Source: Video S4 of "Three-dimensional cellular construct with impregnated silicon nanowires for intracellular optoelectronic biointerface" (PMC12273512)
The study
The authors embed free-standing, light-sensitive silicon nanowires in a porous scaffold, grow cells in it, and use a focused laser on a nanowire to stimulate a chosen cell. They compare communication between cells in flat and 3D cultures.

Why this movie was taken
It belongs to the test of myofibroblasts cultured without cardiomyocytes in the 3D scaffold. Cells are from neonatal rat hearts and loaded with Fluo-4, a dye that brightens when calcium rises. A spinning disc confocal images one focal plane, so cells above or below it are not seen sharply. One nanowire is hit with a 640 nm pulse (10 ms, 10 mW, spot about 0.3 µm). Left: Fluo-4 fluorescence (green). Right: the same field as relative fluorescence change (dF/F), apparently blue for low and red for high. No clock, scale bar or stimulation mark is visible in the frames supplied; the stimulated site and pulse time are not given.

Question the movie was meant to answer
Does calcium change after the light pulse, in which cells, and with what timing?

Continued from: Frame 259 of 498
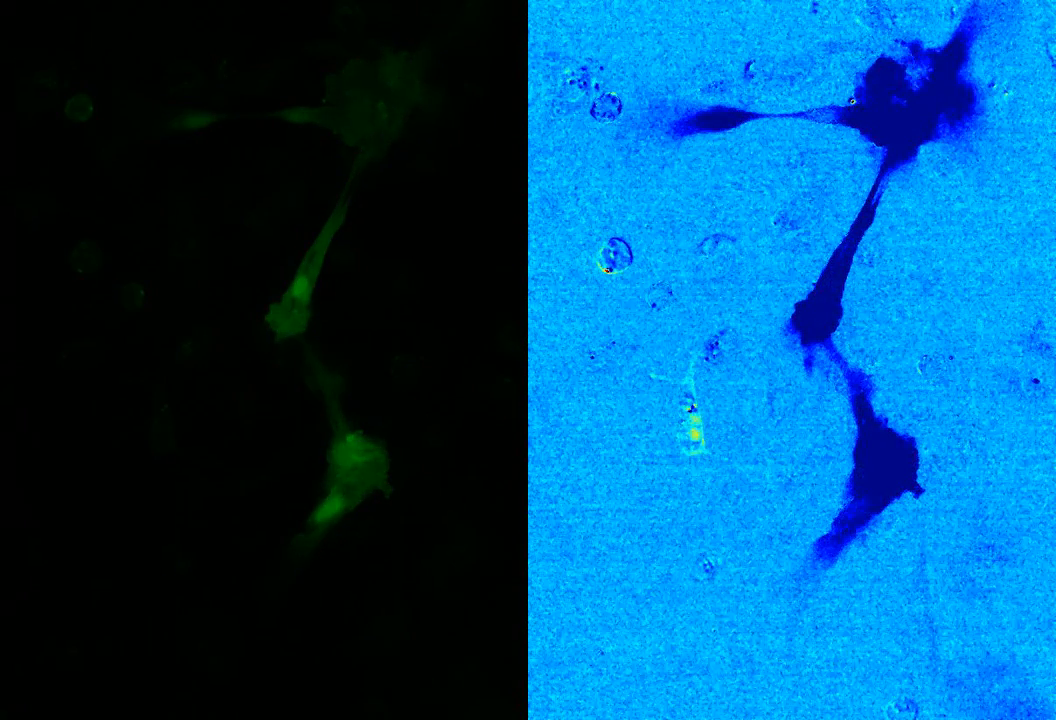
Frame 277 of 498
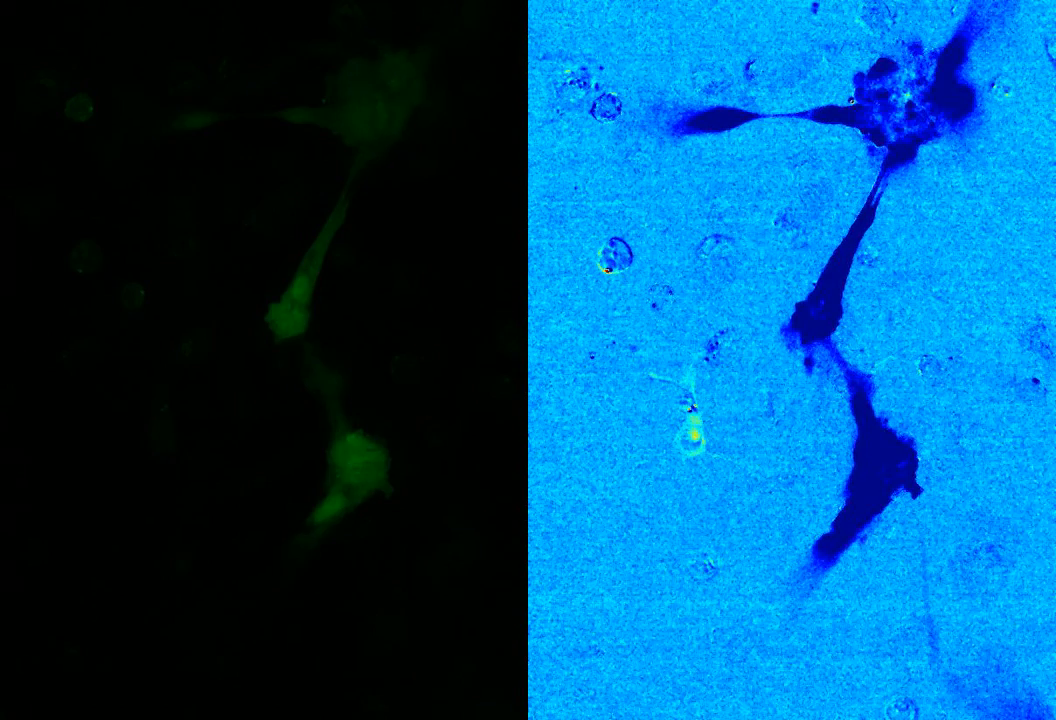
The myofibroblasts finish clearing calcium, and a new rise probably begins in the clusters. The followers are the last to empty: the cell touching the upper cluster reaches the map's floor by about frame 268, and the distant out-of-focus cell is further below baseline by 277. Nuclear spots in the spindle cells lose contrast again in raw Fluo-4, as expected from late draining.

At frame 274 a small patch at the upper cluster's top edge rises above baseline, and by 277 speckled patches across that cluster lift off the floor. Raw Fluo-4 also brightens in the small and lowest clusters, where the map barely registers it, while the spindle cells remain low. This repeats the earlier order, with clusters leading.

A patch at this edge also preceded the frame 62 rise, so bleb movement now seems a less likely explanation for it. The edge could hold an initiating cell, but nearly simultaneous brightening elsewhere leaves that unproven.

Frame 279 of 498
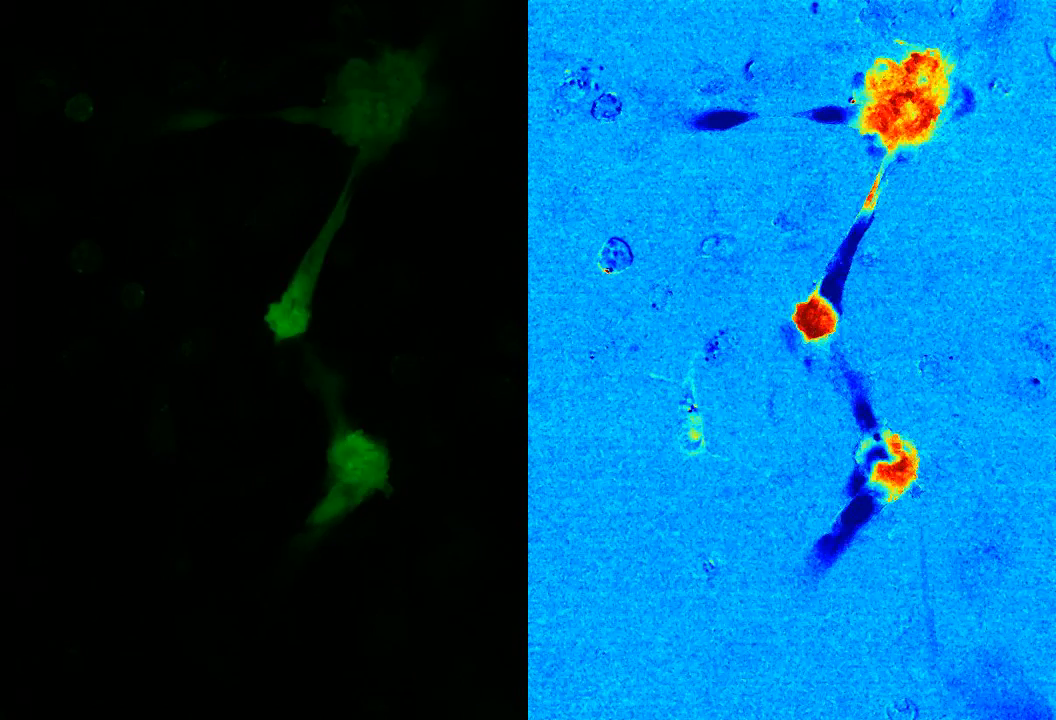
All three clusters now fire the calcium rise that was just starting at frame 277. Between two successive images, the upper cluster, the small cluster and one side of the lowest cluster go from near the dF/F floor to near its top, and raw Fluo-4 brightens with them. The leaders match those at frames 62 and 170, supporting fast, probably electrical coupling or a shared trigger.

The strand at the upper end of the long spindle cell also rises while that cell's body stays at the floor. It runs from the upper cluster and may be a separate process, but its continuity to the small cluster is unresolved.

Followers have begun to respond: low signal in the pair beside the upper cluster retreats to oval, probably nuclear regions. The distant cell has not changed yet. The isolated cell stays steadily raised and shows no step here, so this onset needs no new rise in that cell.

The three active phases seen so far begin near frames 62, 170 and 279, about 108 frames apart. Within each phase the clusters beat much faster, so the tissue shows two rhythms: beats, and slower switching between active and quiet states.

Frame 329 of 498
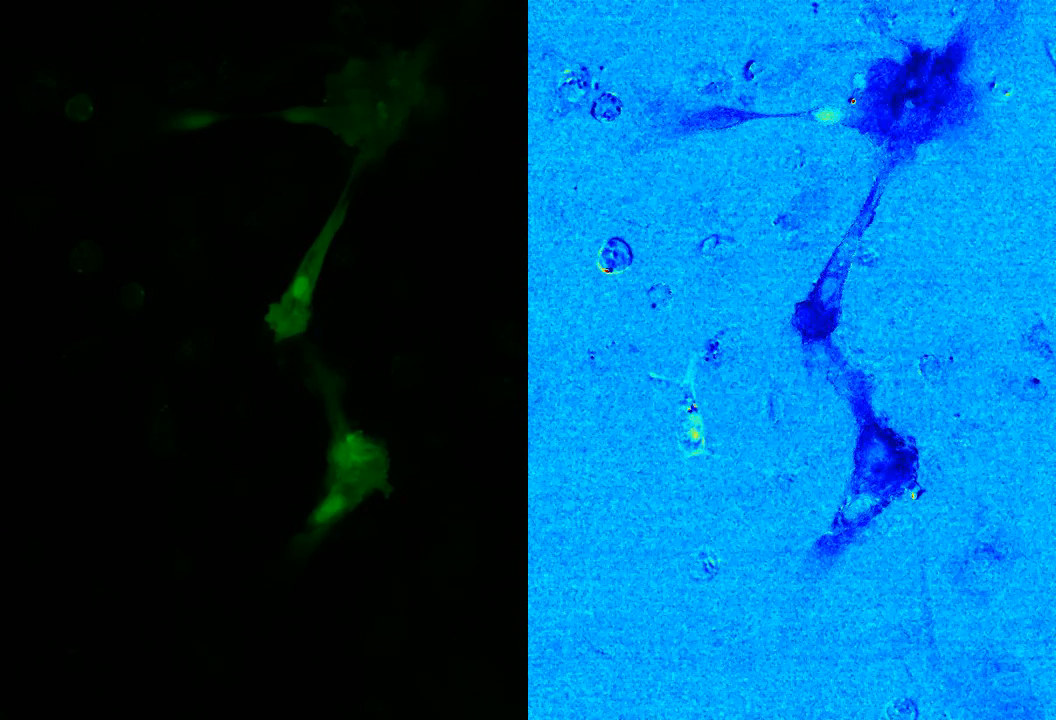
The follower myofibroblasts join the rise that the clusters began, and the clusters then beat several times before the network clears calcium abruptly. By frame 287 the spindle cells are strongly raised, the long one above the clusters themselves, and the distant cell brightens too, so the clusters-first order holds for a third time.

After the first peak near 281, the clusters dip by 294, the small one furthest, and then beat in step near 297, 304, 313 and 321, with the small cluster about an image behind. These are brief repeated rises rather than a plateau. The long spindle cell's body declines through them, with only slight ripples, while the strand beside it follows the clusters beat by beat. That supports a separate process or cell in the strand, and slow calcium handling in the spindle body.

Between 321 and 329 nearly every connected cell drops below baseline. The probable nucleus of the cell touching the upper cluster stays above it, and raw Fluo-4 shows bright nuclei elsewhere, again fitting late draining. The shared shutdown supports coupling. The isolated cell stays raised and takes no part.

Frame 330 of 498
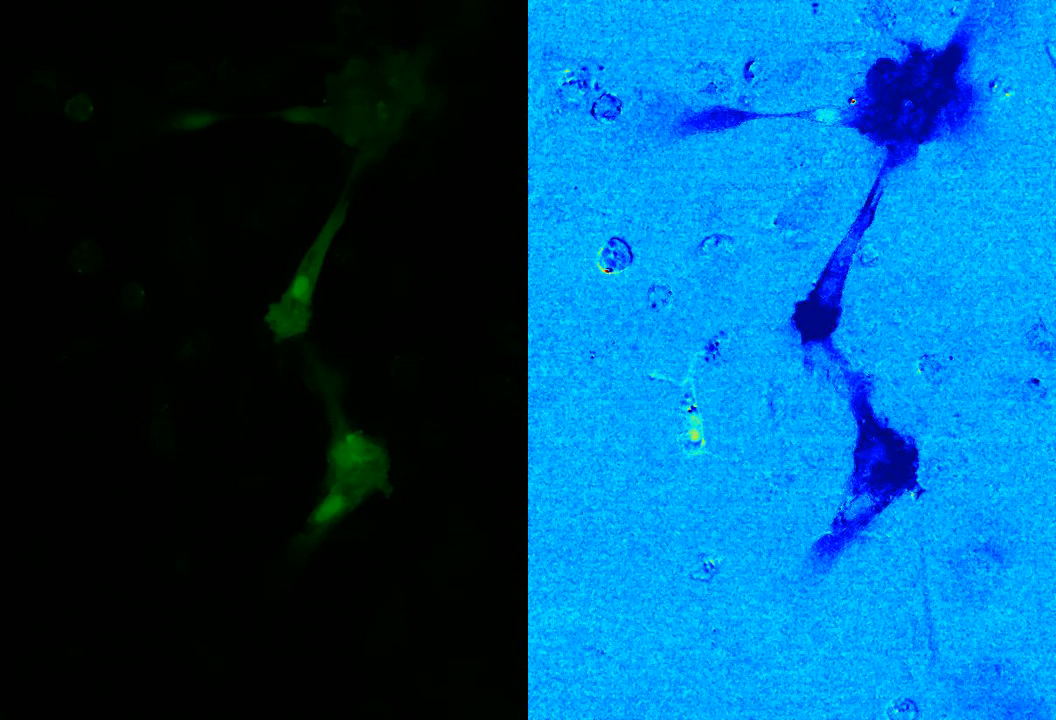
The connected myofibroblasts are still clearing calcium, and a single image step is enough to show the fall deepen across the network. The upper, small and lowest clusters, already well below baseline at 329, are nearly all at the map's floor by 330, while the spindle cells' cytoplasm drops less far. Raw Fluo-4 falls in the same step, by about a tenth in the clusters and less in the spindle cells.

The probable nuclei follow while still lagging. The one in the cell touching the upper cluster falls from clearly above baseline to only slightly above it, and the oval in the long spindle cell darkens but stays higher than its surroundings. Both fit nuclear calcium escaping through pores into cytosol already emptied by pumps, probably SERCA and plasma-membrane exporters.

The isolated body, whose thin forked processes show it to be a small attached cell, stays raised. That argues against lost illumination and again sets it apart from the network's rhythm. No cell shows a new rise.

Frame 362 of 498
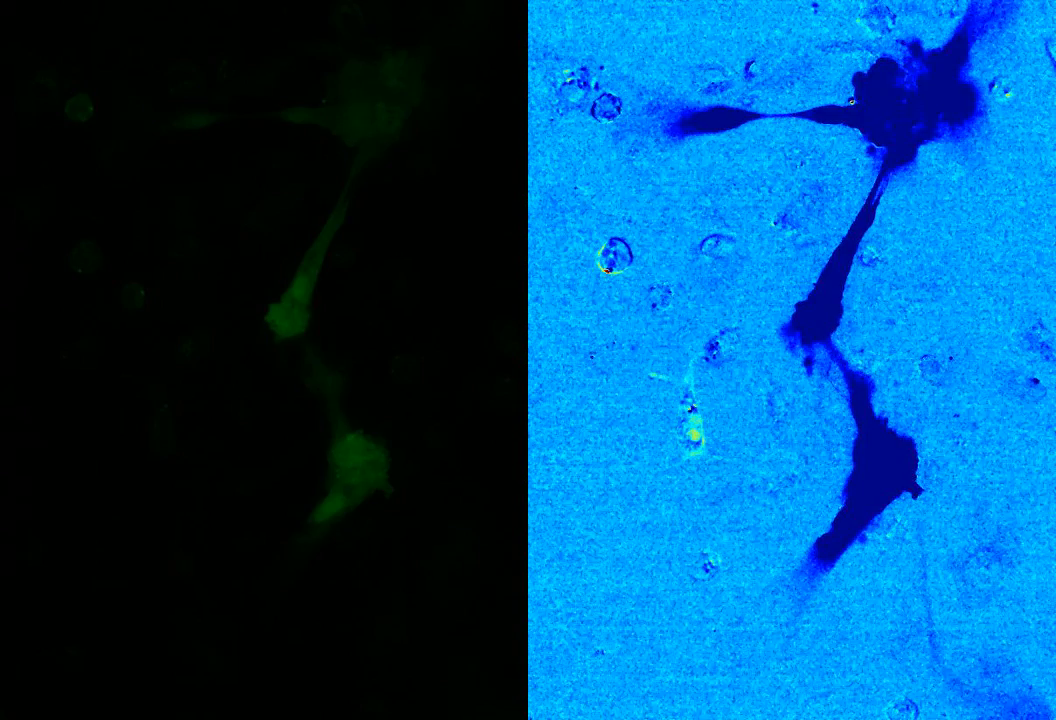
The connected myofibroblasts finish clearing calcium and settle into another quiet phase. Most of the network is at the dF/F floor by frame 335. The probable nucleus of the cell touching the upper cluster is only a trace above the floor then, and is lost by 341. In raw Fluo-4, the compact spots in the long spindle cell and the lowest cluster's tail keep fading until about frame 346, after the map has saturated, again consistent with nuclei draining late. The distant cell is already close to its quiet level by 334, so the spindle nuclei are the last to empty.

At frame 334 the faint bodies outside the network, including the isolated cell, brighten together by a few percent and fade within several images, as they did at 167, and the network's fall looks steeper across that step. A short imaging pause explains both. If light was given again then, it evoked no clear extra rise: the isolated cell changes no more than the others, and the network keeps clearing for more than 20 frames.

Between 358 and 362, raw Fluo-4 creeps up in the upper and small clusters, with faint speckles in the upper one. Similar signs came just before the rise at 279, so this could be the next onset.

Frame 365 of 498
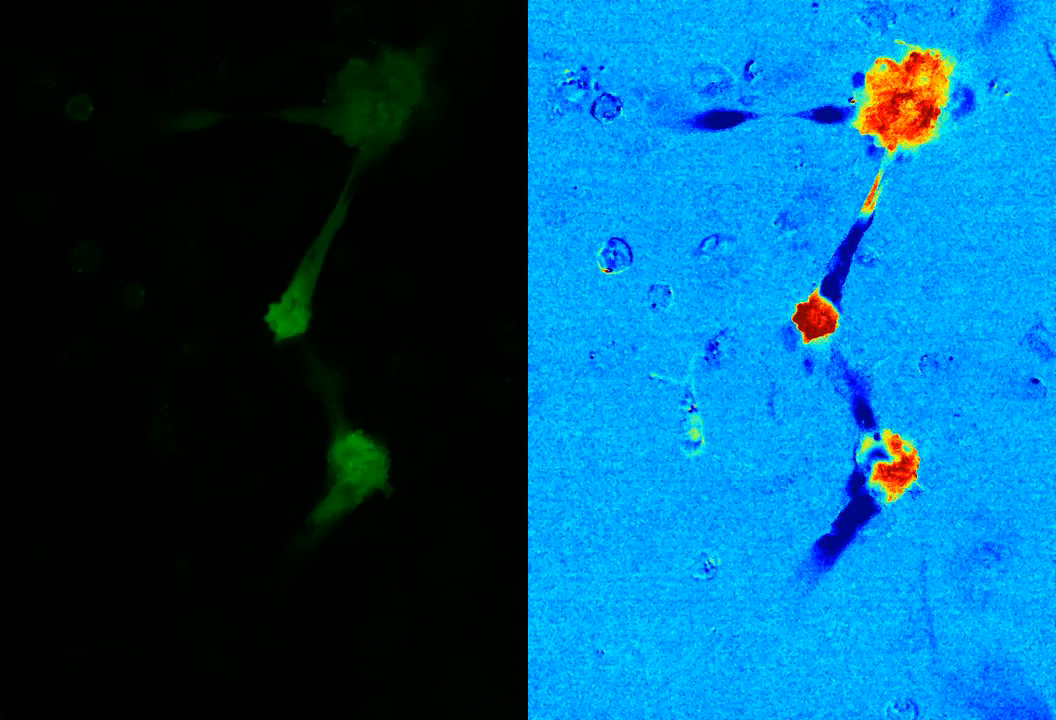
The clusters fire a fourth calcium onset after a quiet phase, confirming that the faint speckles at frame 362 were its start. At 363 raw Fluo-4 has covered about a third of its rise in the upper cluster, the small cluster and one side of the lowest cluster alike. The upper one looks ahead in the map only because it lifts off the floor sooner. By 365 all three are strongly raised. No lag can be resolved between them, which again suggests electrical spread or a shared trigger.

The strand rises too, while the adjoining long spindle body stays low, further supporting separate cells or processes. Several rounded bodies at the upper cluster's margin also stay low, so not every member fires. In the pair beside it, cytoplasm is approaching baseline around low ovals, probably nuclei filling late. The cell bridging the small and lowest clusters is below baseline but its raw signal has started up.

This active phase begins about 85 frames after the last, rather than 108, so the slow rhythm is not a strict clock. The isolated cell shows no step at this onset, and nothing marks a light pulse here, so spontaneous firing is the simplest explanation.

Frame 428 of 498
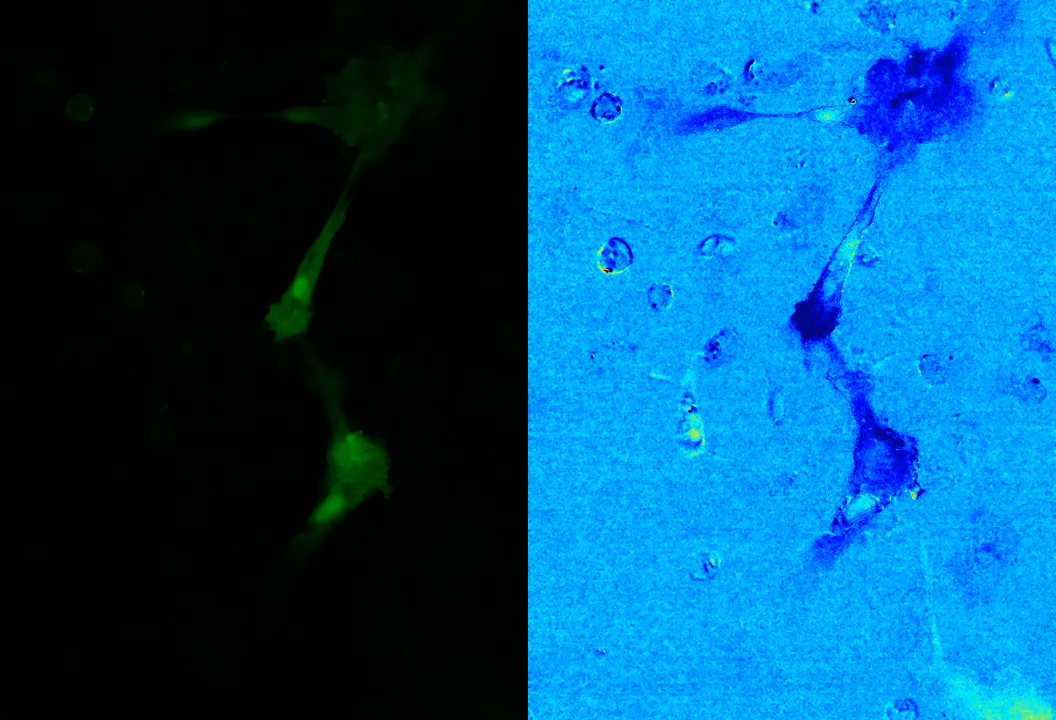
The network repeats the clusters-first sequence, beats through another active phase and then partly clears. By frame 375 calcium has reached the long spindle cell, the pair beside the upper cluster, the lowest cluster's tail, the distant cell and the cell bridging the small and lowest clusters, whose raw signal more than doubles from its quiet level. The upper cluster peaks near 367, 383, 392, 399, 412 and 420, and the lowest cluster keeps step. The small cluster is less regular and trails in some beats, and at 417 neighbouring parts of the upper cluster are high and low at once, so coupling is not perfect.

Frame 407 is a deep trough between beats rather than a return to rest. The spindle body is below baseline by 397 while the clusters beat on, so leading a rise does not mean clearing first. The bridging cell is also below baseline at 417, yet its raw signal is nearly twice its quiet level, so it has not fallen silent.

By 428 the network is low again, with nuclei still raised, as expected from late draining, but the clusters remain well above their quiet level. The distant cell, which had fallen near its quiet level by 407-417, is high again by 425: probably a delayed response, or its own activity.

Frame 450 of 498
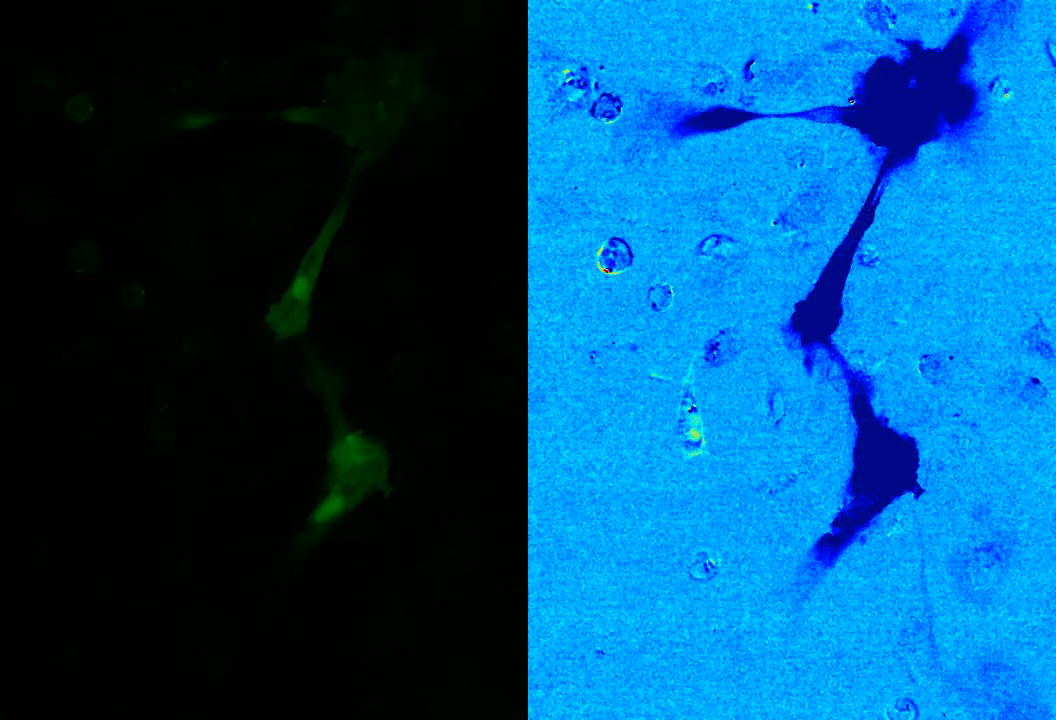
The network fires one more clusters-first beat, then clears more completely than at frame 428. By frame 432 the upper cluster, parts of the lowest cluster and the strand are raised, while mainly the core of the small cluster has responded. Its rim catches up by 433-435, so calcium probably starts in an inner cell or region and spreads outward. The long spindle cell rises a little, but the pair beside the upper cluster and the lowest cluster's tail mostly only approach baseline. Weak coupling or incompletely refilled stores could explain these partial responses.

The distant cell declines slowly from its earlier high, with no clear new peak after this beat, so it does not answer every beat of the clusters.

The upper cluster clears in patches at 439, and the network is low by 443. Probable nuclei stay higher until about 446 and reach the map's floor by 450, repeating late draining. The isolated cell stays raised; no new light response is identifiable.

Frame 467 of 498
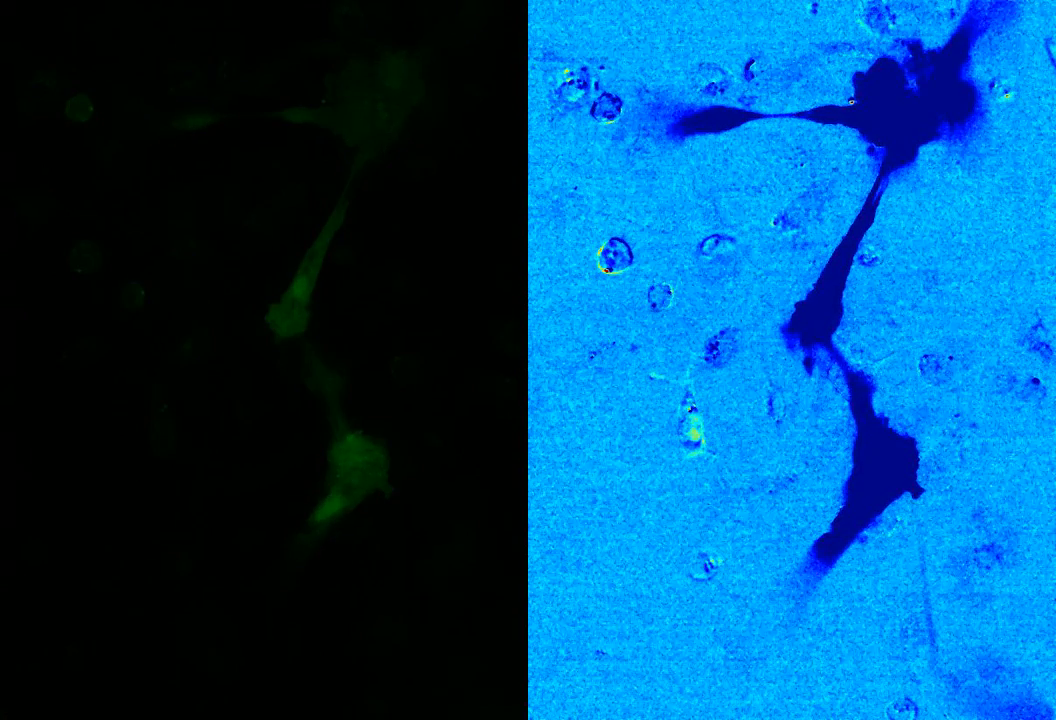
The connected myofibroblasts are in another quiet phase, clearing the last of their calcium, and the upper cluster may be starting its next rise. The cell touching that cluster still sits slightly above the dF/F floor at frame 450 and reaches it by about 459, while the distant out-of-focus cell sinks further below baseline by 467, again among the last to empty.

In raw Fluo-4, the probable nuclei of the long spindle cell and the lowest cluster's tail remain bright at 450, then fade, mostly by about 461. Their merging into the floor by 450 therefore reflected the map's limit, not finished draining. Slow escape through nuclear pores still fits best.

From 464, faint speckles lift off the floor near the upper cluster's top edge, and by 467 they form a small patch. Similar patches preceded earlier onsets, but no other cluster has visibly joined. The isolated body stays raised, and nothing marks a pulse response.

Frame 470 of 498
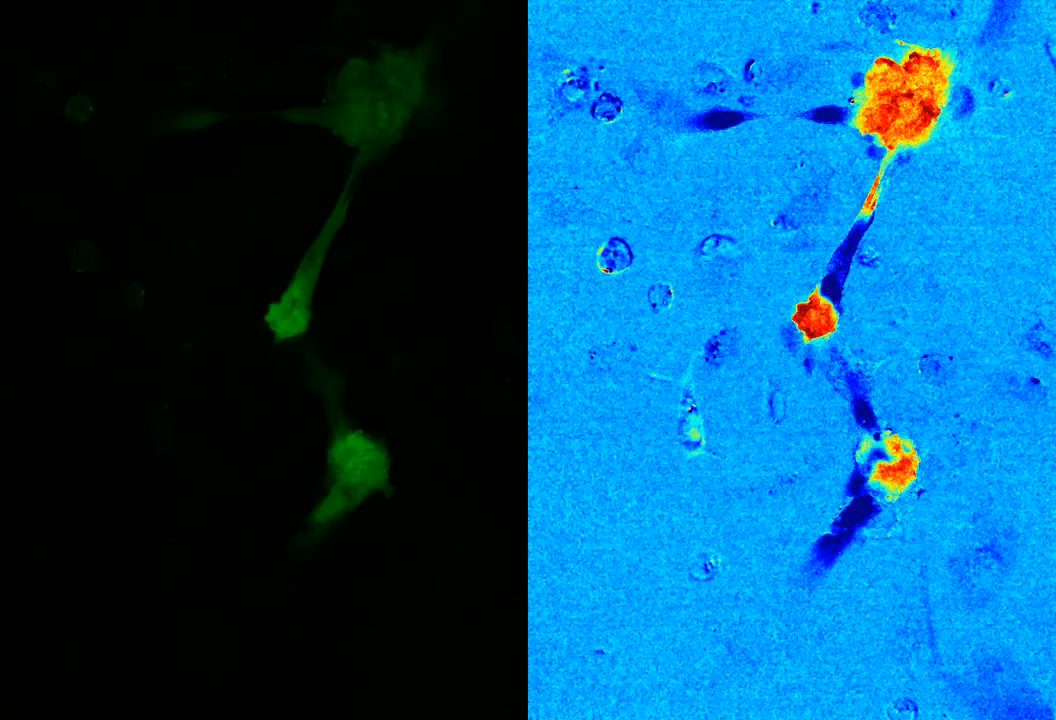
The clusters fire again, confirming that the patch at frame 467 was the start of a rise. By 468, raw Fluo-4 has already covered more than half of its rise in all three clusters, in a mottled pattern across the upper one, in the core of the small one and on one side of the lowest. The map makes the upper cluster look well ahead, but most of that comes from the others starting deeper below its floor. By 470 all three are strongly raised. So small a lag across separated clusters still favours electrical spread or a shared trigger.

The small cluster again fills from core to rim, as at 432-435, and the same order holds in its raw signal. Calcium, or the cells that fire first, therefore probably lie inside it.

The strand rises beside the still-low long spindle body. Cytoplasm of the pair beside the upper cluster nears baseline around low ovals, fitting nuclei that fill late. The distant cell has not yet risen.

The isolated cell stays slightly raised and does not join. Recurrence favours spontaneous firing; no new light response can be singled out.

